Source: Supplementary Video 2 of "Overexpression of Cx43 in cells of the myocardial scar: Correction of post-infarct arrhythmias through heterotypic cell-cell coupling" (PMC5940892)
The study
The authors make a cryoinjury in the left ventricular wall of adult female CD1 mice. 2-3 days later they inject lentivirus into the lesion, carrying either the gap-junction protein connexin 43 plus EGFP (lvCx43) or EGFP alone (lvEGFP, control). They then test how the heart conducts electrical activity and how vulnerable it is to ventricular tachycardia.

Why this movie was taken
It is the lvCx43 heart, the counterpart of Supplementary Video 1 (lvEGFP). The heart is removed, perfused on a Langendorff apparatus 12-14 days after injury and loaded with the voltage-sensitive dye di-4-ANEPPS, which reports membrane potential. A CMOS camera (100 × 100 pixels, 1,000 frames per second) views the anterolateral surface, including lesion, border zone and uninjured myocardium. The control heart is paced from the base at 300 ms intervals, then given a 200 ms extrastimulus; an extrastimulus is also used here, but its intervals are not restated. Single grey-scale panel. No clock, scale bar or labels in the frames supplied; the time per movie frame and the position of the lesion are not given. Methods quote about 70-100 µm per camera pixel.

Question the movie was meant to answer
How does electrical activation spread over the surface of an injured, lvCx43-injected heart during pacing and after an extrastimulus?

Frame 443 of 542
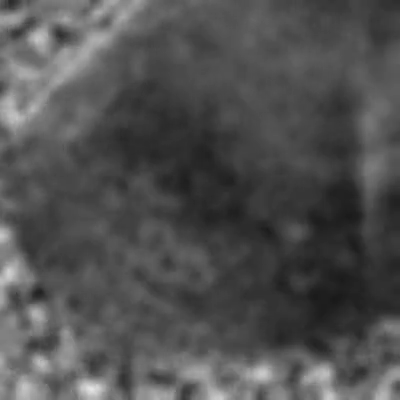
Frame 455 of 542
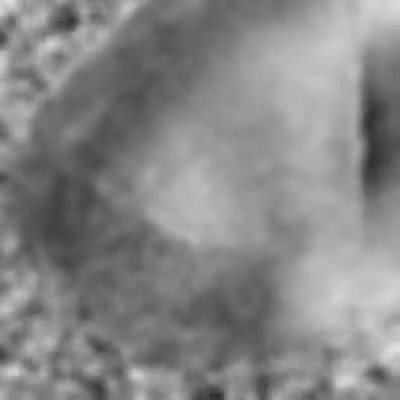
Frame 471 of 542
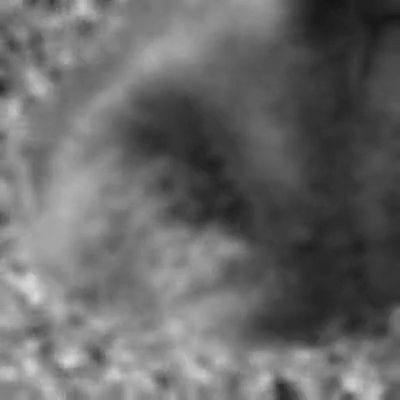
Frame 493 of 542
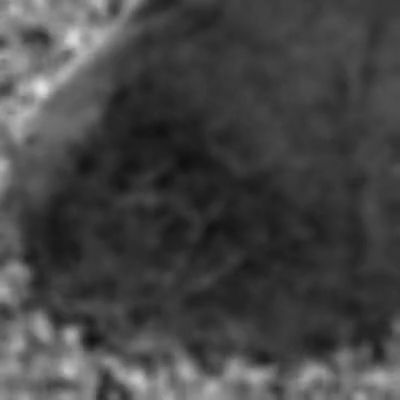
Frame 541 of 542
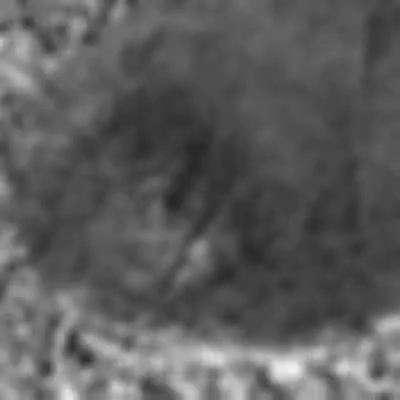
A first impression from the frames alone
The mid-wall patch still recovers before the strip on the premature beat, although it no longer fires first. Seen: on regular beats the patch is active before the strip (51, 201, 351) and recovers before it (61, 211, 361), so firing order alone could explain recovery. On the premature beat activation runs base, strip, patch (448-455). Even so, at 471 the mid-wall is a dark core with a lighter arch, the strip, still lingering between it and the recovered base. Recovery order has separated from activation order. Inference: the patch may have intrinsically shorter action potentials, with stronger repolarising current or different coupling, so the notes' rule that recovery follows firing order would be incomplete here. Alternatives are a hidden deep breakthrough under the patch, the strip's weak and slurred premature upstroke, or motion. The dark core overlaps the patch only approximately. Repolarisation gradients near an injury matter because they set where a premature wave can block.

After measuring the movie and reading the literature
Early beat gives prolonged weak signal beside injury
On the single premature beat filmed in one mouse heart, a narrow strip beside the injured zone lights up before its neighbouring patch yet fades after it, because the strip's own signal becomes half as tall and much longer, and the movie cannot show that the patch recovers faster.

First, the limits. This is one heart with one premature beat; the raw voltage is not available, motion was not tracked or blocked, and the control movie is too noisy to test the effect. Recovery order therefore cannot be established.

What is seen is clear. On three of three regular beats a mid-wall patch lights up about 2 ms before the strip beside the basal muscle, and fades first. On the one premature beat the strip lights up about 3 ms before the patch, yet still fades last, now by about 10 ms. Each order holds in 26 of 26 neighbouring image rows and far exceeds quiet noise. Roughly a third to a half of the dark core's contrast is resting background, but the ring survives its removal.

The first reader suggested that the patch has shorter action potentials. The measurements point to the strip instead. Its pulse halves in height and widens from about 10 to 17 frames, while the patch goes only from 9.4 to 10.5. A delayed copy of its own regular pulse fits the strip badly in 26 of 26 rows (R2 0.65-0.77), but fits patch and base (0.85-0.98).

Whether the strip fires twice is less certain. Two copies 20-24 ms apart fit it best in 20 of 26 rows, but one stretched pulse is nearly as good, and the same comparison favours two copies even in basal muscle and on a regular beat. Prolonged or split activation is about 50% likely, two discrete steps about 30%. Beat-linked motion, a longer action potential, and mixing of surface and deep signals all remain possible.

Nor does fading mean recovery. Pulses are far narrower than the paper's raw traces and are followed by an undershoot, so the display is strongly filtered. It is not a clean derivative: areas balance poorly, above all on the premature beat, and the patch looks more like high-passed voltage. Undoing a short-time-constant filter makes the patch recover later on regular beats; a long one makes it recover earlier. On the premature beat the answer is undefined or depends on that choice. The faster-patch idea is thus not supported, though not excluded.

The paper prints a similar ring in Fig. 4b without comment; Figs 2 and 3 hold no mapping. The nearest paper I opened, PMC6798176, shows that optical upstrokes in mouse hearts slow with conduction. What is left as new is a single example at a lesion border on an early beat. No effect of Cx43 was tested.

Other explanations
1. Patch intrinsically repolarises faster (first reader), about 10%. For: it fades first on 4/4 beats; with long time constants it also recovers first. Against: even as displayed, patch and strip widths differ by only 0.4-1.1 frames on regular beats, and the premature difference comes from the strip widening; with short time constants the patch recovers later on regular beats.
2. Truly prolonged strip action potential, about 12%. For: single-stretch fit 0.94-0.98, width x1.6-1.7, and not worse by BIC in 6/26 rows; strip recovers later for long time constants. Against: amplitude halves; earlier beats normally shorten action potentials (established knowledge).
3. Beat-linked motion, about 15%. For: lower rim brightens at 465, when the shoulder appears; a small late component appears even in base; no contraction blocker in the Methods, only side restraints. Against: in quiet frames strip-patch correlates only 0.17 with the rim and never exceeds 11 grey; rim peaks at 66 and 366 coincide with a darker strip. Motion was not tracked directly, so it is not excluded.
4. Surface plus deeper or scattered signal in one pixel, about 13% as sole cause. For: weaker second component across mid-wall at about the same time. Cannot be tested in a surface view.
5. Static display background: shown, but only +13 of 24-37 grey.

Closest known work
Nearest: PMC6798176 (passages opened): in mouse hearts optical upstrokes slow in proportion to conduction slowing because a pixel averages asynchronous tissue. Same idea; differs in using ischaemia, flecainide or carbenoxolone over whole hearts, not a lesion border on a premature beat.
PMC5940892 (source, opened): similar ring in Fig. 4b, not discussed.
PMC4886689 (passages opened): mouse ventricular scar, Cx43-dependent passive signals, smaller, slower and longer than in muscle; no premature-beat strip in the passages read.
PMC9901579 (passages opened): sheep; upstrokes evaluated for multiple activation components by derivative peaks.
PMC4533242, PMC6450465, PMC10187631, PMC9043407 (search openings only): border-zone block lines, alternans or repolarisation heterogeneity.
Left as new: only the place and condition, a strip by a cryolesion in one lvCx43 heart whose signal halves and lengthens on one premature beat.

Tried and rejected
Duplicate frames: none. Noise: rejected. Static background alone: rejected. Basal-template two-pulse fit: not specific, as it also prefers two pulses on regular beats. Own-pulse fit at five hand-picked sites was extended to all 26 rows with the same models in patch, base and a held-out regular beat; this weakened the two-step claim. Deciding recovery order by inverting the display filter: depends on the assumed time constant, so abandoned. My earlier claim that positive and negative areas nearly cancel was too strong, especially on the premature beat. Control movie net areas: mixed because of noise.

